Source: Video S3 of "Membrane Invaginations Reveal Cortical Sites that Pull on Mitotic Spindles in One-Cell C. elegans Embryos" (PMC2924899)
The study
The authors work on one-cell C. elegans embryos, where the mitotic spindle is positioned by forces acting between astral microtubules and the cell cortex. They perturb the acto-myosin cortex, microtubules and force-generation genes, and examine the plasma membrane and the spindle.

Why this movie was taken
It is a drug test of the roles of actin and microtubules. The embryo expresses PLCδ1-PH::GFP (white), a probe for plasma membrane phosphoinositides. F08F8.2 RNAi (written f08f8.1 in the caption) makes the embryo permeable to drugs; it was dissected in Shelton growth medium to keep osmotic balance. Cytochalasin D, which disrupts the actin cortex, is added during filming, and nocodazole, which depolymerizes microtubules, is added later with cytochalasin D still present. The caption puts the first addition in anaphase; the frames do not mark the additions. Single fluorescence panel, one frame every 5 s, played at 10 frames per second (50× real time); some frames are repeats. No clock, scale bar or anterior/posterior label.

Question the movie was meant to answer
Does the plasma membrane change in shape or behaviour when the actin cortex and then the microtubules are disrupted, and if so where and when?

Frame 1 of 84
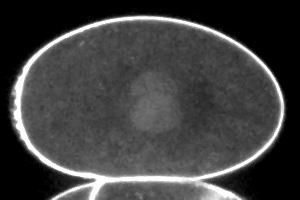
The one-cell embryo is preparing to divide, with its cortex apparently still intact. PLCδ1-PH::GFP binds PI(4,5)P2 and outlines the plasma membrane, while unbound probe fills the cytoplasm and is somewhat enriched in the nuclei. Two touching, nucleus-sized lobes lie near the cell centre, stacked across the long axis. These are most likely the paired pronuclei after centration and rotation, before a spindle has formed, so anaphase still lies ahead.

In this embryo, cortical dynein, anchored by Gα, GPR-1/2 and LIN-5, is known to pull on astral microtubules, more strongly at the posterior during anaphase. The membrane should feel the reaction to that pull, and the actomyosin cortex beneath it gives it the stiffness to resist. Cytochalasin D will test whether the membrane yields once actin is disrupted, and nocodazole whether any deformation needs microtubules.

For now the membrane's cytoplasmic face is smooth, with no inward folds or tubes and no furrow. One pole has a scalloped outer edge, probably excess membrane ruffled against the eggshell. It could hint at the anterior, but polarity is not established here. The neighbouring embryo, which has an internal cell boundary, has already divided. Since PH::GFP reports neither actin nor microtubules, their state has to be inferred.

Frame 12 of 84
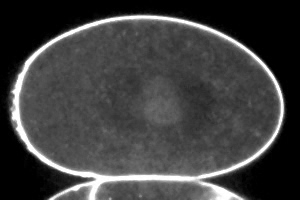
The embryo is carrying its paired pronuclei toward mitosis, with their envelopes probably only starting to become leaky. Over about a minute the two lobes shrink by roughly a third in area, yet lose only about a fifth of their excess PLCδ1-PH::GFP and remain recognisable. Most of the probe is therefore still held inside, so late prophase or the very start of prometaphase fits best, well before anaphase.

The pronuclear complex also rocks along the long axis: it moves toward the scalloped pole, swings back by about 7% of the cell's length within about 15 s, then settles slightly farther from that pole. The cell outline does not move with it, so forces on the asters are probably already at work. A strong probe-poor zone, present from the start, lies on the side away from the scalloped pole, and a weaker one lies on the other side. They probably mark centrosomes with dense asters aligned on the future spindle axis. The spindle normally shifts posteriorly in this embryo, so the net displacement weakly favours the scalloped pole as anterior.

The membrane's inner face remains smooth, without inward tubes or a furrow. Whatever moves the pronuclei is not visibly deforming it.

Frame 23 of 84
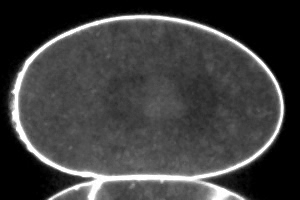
The embryo is moving into spindle assembly as its pronuclei lose their last identity as compartments. The lobe nearer the neighbouring embryo stays round and recognisable for the first half of the interval, then dims; by the end the excess PLCδ1-PH::GFP has dropped by a further two fifths and only a haze remains between the poles. Unbound probe is probably escaping through permeabilised envelopes, so prometaphase to metaphase fits now.

The probe-poor zone toward the scalloped pole becomes slightly better defined, as expected if its centrosome is maturing and its aster excludes labelled material, but it stays much weaker than the zone on the other side. The earlier rocking has died down: the haze shows no sustained shift toward either pole and no clear splitting, so anaphase is not evident.

The membrane's inner face stays smooth, still without tubes or a furrow. In the neighbour, small bright protrusions appear along the membrane and its internal boundary roughens. Nothing yet shows that cytochalasin D has been added, so this is probably ordinary membrane activity.

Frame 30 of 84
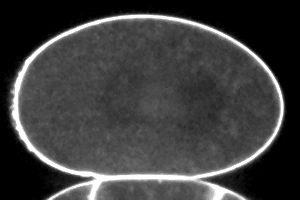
The embryo is holding its mitotic spindle near the cell centre, probably in metaphase or close to anaphase onset. In roughly half a minute, the PH::GFP haze between the presumed asters becomes fainter, consistent with continued mixing of former nuclear probe into the cytoplasm. The probe-poor zone farther from the scalloped pole remains the more distinct and lies slightly farther out by the end. This could reflect early pole separation or a small posterior pull, but the haze wavers too and does not split, so anaphase is still unproven.

The membrane keeps a smooth inner face, with no persistent inward tube and no furrow. A faint streak beside it late in the interval is too brief to count as an invagination. The neighbour's membrane protrusions do not multiply, and its internal boundary looks no rougher. Either the actin cortex is holding the membrane, or the pulling forces remain too weak to deform it visibly.

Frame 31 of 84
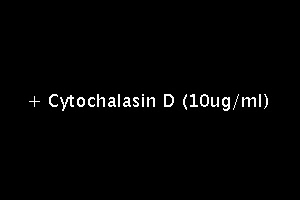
The embryo itself cannot be read here: a title card announces cytochalasin D at 10 µg/ml, placing the addition at this point in the sequence. The embryo and its neighbour seen up to now were therefore almost certainly untreated.

The smooth inner face of the PH::GFP-labelled membrane becomes the baseline with actin presumably intact. The last view showed a spindle without clear pole separation, while the caption gives anaphase, so the embryo was probably near anaphase onset, when cortical pulling is known to rise.

Cytochalasin D caps actin barbed ends and should weaken the cortex once it crosses the permeabilised eggshell, but its entry time is unknown, as is any filming time lost behind the card. Because rising anaphase force and drug action may coincide, new membrane deformation would not by itself separate them.

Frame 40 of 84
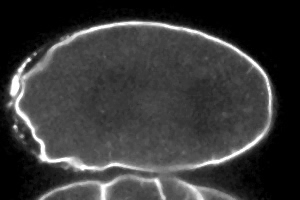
The embryo has shrunk and its membrane has begun to yield inward. Back in view after the card, the cell's optical section is about a sixth smaller and its membrane has come away from the surrounding shell and the neighbour. Water loss on changing the medium, or a collapse of cortical support, could do this, and either would leave slack membrane that is easier to pull.

PLCδ1-PH::GFP now marks a thin, straight line running inward near the presumed posterior pole, roughly toward the nearer aster. A few shorter nubs lie on the opposite flank, and a fainter streak rises from the neighbour-facing flank in the presumed anterior half. Their narrow shape suggests tubes drawn from points of force, but one view cannot show growth or prove that microtubules pull.

Two probe-poor zones still flank the central haze, spaced at about a third of the shortened cell's length rather than just under it, which modestly supports anaphase. Rising force may therefore contribute. No furrow has formed.

The scalloped pole has buckled away from bright material left outside it, a broad wrinkling that fits the loss of volume or cortical tension better than local pulling. The neighbour shows more internal boundaries, consistent with continued division or a shifted view.

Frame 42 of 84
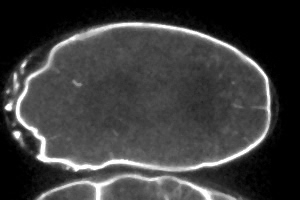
The embryo's membrane is forming short-lived inward tubes, as expected if individual microtubule-linked motors pull on a membrane poorly backed by actin. In wild-type embryos such invaginations are known to depend on microtubules and on the cortical force generators [PMC6214656]. At the presumed posterior pole a small PH::GFP nub becomes, about 5 s later, a long straight line pointing at the nearer aster, with a separate segment in line with its inner end. It could be a tube that has broken or one partly out of the focal plane.

The earlier line on the posterior flank has gone, but the scalloped pole and the neighbour's boundaries also change appearance at that step. The view probably shifted, so that disappearance need not be a retraction.

That speed of growth is compatible with dynein-driven pulling, but microtubules have not yet been tested here. The longest tube is posterior, which fits the known stronger pulling there. The presumed anterior half responds too, with faint streaks at the pole, a nub on the neighbour-facing flank and an unattached curved piece.

The neighbour shows thin inward streaks, suggesting a response not unique to the one-cell stage. Both aster zones persist, without a furrow.

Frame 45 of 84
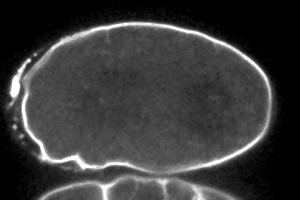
The embryo's membrane yields at several sites together, in both halves, and then few tubes remain in view. At first the posterior tube persists and lengthens toward its aster, with shorter tubes beside it. At the same time a long tube rises from the neighbour-facing flank in the presumed anterior half and points toward the anterior aster, growing from a site where a nub was already present. Both asters therefore probably pull, though the posterior pole has the brightest tube.

About 5 s later the posterior tubes are gone while PH::GFP puncta lie near that aster. They may be tube remnants severed and carried inward, though tubes cut crosswise by the focal plane would look the same. The anterior flank tube lasts another view and then disappears, leaving only a faint streak on the opposite flank.

This thinning out is not good evidence that pulling has paused. The scalloped pole, the bright material outside it and the neighbour's boundaries return over the same seconds to nearly their appearance in the first view after the card, so the plane of view has probably shifted back. That also accounts for the scalloped pole seeming to smooth. Nocodazole has not been announced, both probe-poor aster zones persist, and no furrow appears.

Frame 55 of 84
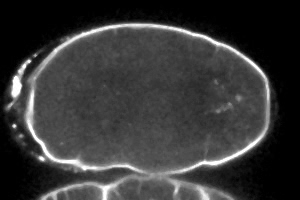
The embryo's membrane keeps yielding inward, first in both halves and then mainly at longer-lasting posterior sites. Early on, a row of short PH::GFP tubes stands on the neighbour-facing posterior flank while a longer one descends from the opposite flank in the presumed anterior half. Within about 5 s the anterior tube is replaced by puncta that linger near its tip, as expected if it broke up or left the focal plane.

Shallow indentations then form on both posterior flanks near the level of the aster, with thin tubes running inward from their tips. The tube facing the neighbour persists over several successive views. Such angular bases suggest sustained pull on a soft cortex. They are unlikely to be a cleavage furrow, since they lie well posterior to the midpoint between asters.

Membrane-derived material probably gathers at the posterior aster: a faint streak there is followed by brighter puncta and short strings on its poleward side. Inward-carried tube fragments fit this, but endosomes or tubes crossing the focal plane could look alike.

The scalloped pole and the opposite pole flatten, although the cell section stays nearly constant in size, so altered cortical tension is likelier than further volume loss. Nocodazole is still unannounced, so microtubule dependence remains untested.

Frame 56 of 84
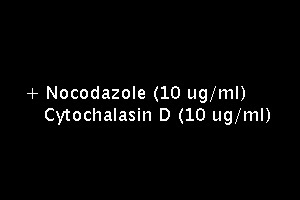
The embryo is hidden here by a second title card announcing nocodazole at 10 µg/ml with cytochalasin D kept at 10 µg/ml, so the test now moves from actin to microtubules. Every tube seen since the first card therefore formed before this addition, with microtubules presumably intact, and the lull around frame 45 cannot be blamed on nocodazole.

The last view sets the baseline: faint PLCδ1-PH::GFP tubes rise from angular indentations on both posterior flanks, with puncta and short strings near the posterior aster. Nocodazole binds tubulin and prevents its assembly, so dynamic astral microtubules should shrink once it enters. If they transmit the pull, new tubes should stop and the indentations relax, even though the cortex stays weak. If tubes continue, a microtubule-independent cause such as slack membrane becomes likelier.

Drug entry time and any filming gap are unknown. Cortical force also normally falls as mitosis ends, so disappearance of tubes alone would be suggestive but not conclusive.

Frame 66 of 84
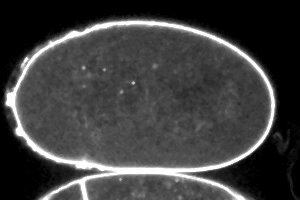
The embryo has refilled its shell and its membrane no longer yields inward, as expected if nocodazole has removed the astral microtubules that transmitted the pull. PLCδ1-PH::GFP marks a smooth, rounded posterior membrane, with neither the angular flank indentations nor the tubes seen before the addition. Only a tiny inward peak remains, on the neighbour-facing flank toward the scalloped pole. Cytochalasin D is still present, so recovery of the actin cortex is an unlikely reason.

The cell's optical section is about 7% larger than before the card and presses against the neighbour again. Swelling would take up slack and raise membrane tension, which could suppress tubes without any loss of microtubules.

The probe-poor zone toward the scalloped pole has broken up, which fits microtubule loss. The posterior one persists as an irregular patch about as dark as before, so aster disassembly is not established; organelles may be slow to mix back in. Scattered puncta lie mainly in the half nearer the scalloped pole, no longer gathered at the posterior aster, and may be endosomes or tube remnants no longer focused by microtubules.

Mitotic exit could also end the pulling, although no reformed nuclei or furrow are evident. One view cannot exclude brief tubes, and the brighter membrane could hide very short ones.

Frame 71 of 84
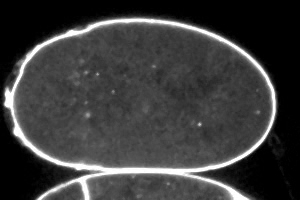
The embryo keeps swelling while its membrane stays free of long inward tubes, so the quiet after nocodazole lasts at least another 25 s. Its optical section grows by about 5% more. PLCδ1-PH::GFP outlines a smooth posterior membrane; one faint nub on the flank away from the neighbour lasts a single view, and the small peak on the facing flank flattens.

Loss of astral pulling fits this, because tubes had previously come and gone within seconds. Rising membrane tension from swelling is a second explanation. Natural timing is a third: in the paper's nmy-2 RNAi embryo (Video S2), long tubes appear over only about 70 s and then stop without nocodazole as the furrow deepens.

The puncta mostly hold position or drift slowly, without converging on an aster. That is far slower than typical dynein-driven transport and fits lost microtubule tracks, although some fade or appear as they cross the focal plane.

The scalloped pole still deforms: its membrane gradually bows inward between broad shoulders and the nearby flank kink deepens. This slow buckling, continuing without tubes, is separate from point-like pulling and probably reflects uneven tension or attachment to the shell during the volume change. Neither a furrow nor clear nuclei appear.

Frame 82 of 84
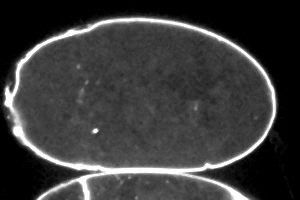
The embryo's membrane still forms no long inward tubes over roughly another 55 s, so the absence of point-like pulling is durable. Swelling has levelled off, so the quiet outlasts the phase of rapid volume change, though the cell stays larger than before nocodazole. One small, sharp PLCδ1-PH::GFP peak arises on the neighbour-facing posterior flank about halfway through and persists, but it does not extend into a tube. Residual microtubules could be tugging there, or slack membrane could be folding beside the contact with the neighbour.

The scalloped pole first rounds out, then buckles inward beside its attachment to the bright outer material, so its membrane fluctuates and does not simply collapse. Haze along the adjoining membrane probably means it is tilting through the focal plane.

The brightest internal punctum drifts toward the neighbour-facing flank by about 6% of the cell's length in 50 s, and several puncta around it move the same way. One in the posterior half creeps in the opposite direction, dims, then returns as a short streak beside the residual probe-poor patch. Such slow, regionally shared motion looks more like cytoplasmic drift than directed transport. Mitotic exit still cannot be excluded, although no furrow or reformed nuclei are evident.

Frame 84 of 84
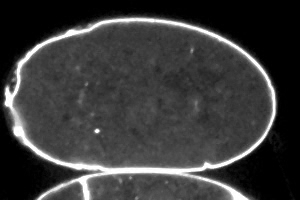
The embryo shows no real change over these last 10 s, so the membrane is still not being drawn into long tubes at the end of the movie, with actin and presumably microtubules both disrupted. The small posterior peak beside the neighbour stays put and does not lengthen, which favours a static fold or adhesion over active pulling, though a few residual microtubules remain possible. A short PLCδ1-PH::GFP punctum comes into view in the posterior half, detached from the membrane; it is probably an endosome or tube remnant entering focus. The scalloped pole stays buckled.

Taken together, tubes appeared after cytochalasin D, more lastingly in the posterior half, and were absent after nocodazole despite continued cytochalasin D. This fits an actin cortex that normally resists microtubule-dependent pulling on the membrane. The cell also shrank with the first drug and swelled again with the second, so slack membrane followed by tension would predict the same order. Dynein's role is inferred from other work, and with one embryo and no nocodazole-free control at this stage, mitotic exit could still contribute.

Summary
In the one-cell embryo, cortical motors are known to pull on astral microtubules, while actomyosin stiffens the membrane they act through. Times are nominal (5 s per frame); the cards hide unknown filming gaps.

Before drugs (frames 1–30, about 0–145 s), the paired pronuclei rocked along the long axis, then gradually lost their PLCδ1-PH::GFP enrichment between two probe-poor asters. The membrane's inner face stayed smooth.

After the cytochalasin D card (from frame 31), the embryo returned at frame 40 with an optical section about a sixth smaller, its membrane detached from the shell, and thin inward tubes. Through frame 55 (about 75 s of views) tubes came and went within seconds. Up to frame 46 they arose in both halves, pointing toward the nearer aster; from about frame 49 posterior flank sites dominated and lasted longer. The apparent lull near frame 45 coincides with a change of view, so it need not be a pause in pulling. The presumed anterior membrane buckled.

After the nocodazole card (from frame 56), the cell refilled its shell: its section was about 7% larger at frame 66 than at frame 55 and grew about 6% more by frame 74. The anterior aster zone had broken up; a posterior dark patch remained. No long tubes appeared through frame 84 (about 90 s), although the anterior membrane kept buckling and one small posterior peak persisted.

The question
Partly. The membrane changes shape when actin is disrupted: it was smooth in frames 1–30, and inward tubes appeared in frames 40–55, at both ends but more lastingly at the posterior. After nocodazole, with cytochalasin D still present, long tubes were absent in frames 66–84. This agrees with other work, in which such invaginations depend on microtubules and cortical force generators [PMC6214656].

The order of events is clear; the cause is less so here. Anaphase force may have risen as cytochalasin D acted. The cell shrank with the first drug and swelled with the second, so slack and then tension in the membrane would give the same sequence. Timing is a further limit: in the nmy-2 RNAi embryo of Video S2, long tubes stop after about 70 s without nocodazole, as the furrow deepens. The missing furrow cannot exclude mitotic exit, because actin disruption blocks cytokinesis. This is one embryo, without a time-matched control.

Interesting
1. Membrane-derived puncta gathered near the posterior aster (frames 49–55), then lay scattered and drifted slowly after nocodazole, neighbouring ones moving together (frames 66–84). Tubes may be severed and carried inward along microtubules. Confidence is low to moderate, since endosomes or tubes crossing focus look alike, and puncta from an anterior tube (frames 46–49) stayed near its tip. Fast volumetric imaging with endosome and microtubule markers, with and without dynein depletion, would test it.

2. Cell size tracked the drug changes: smaller when tubes were present, larger when they were absent. Slack membrane may help tubes form, beyond any direct loss of cortical stiffness. Confidence is high that the section changed and low that this mattered. Holding osmolarity fixed while measuring volume, or adding the drug solvent alone, would test it.

3. The older neighbour showed inward streaks around frame 42, and its several internal boundaries at frames 40–55 were reduced to one in view at frame 66. Membrane pulling may continue beyond the one-cell stage, and incomplete divisions may regress without actin. Confidence is low, because the view and the cell's size also changed. Volumetric imaging of staged multicellular embryos given each drug alone would test both.

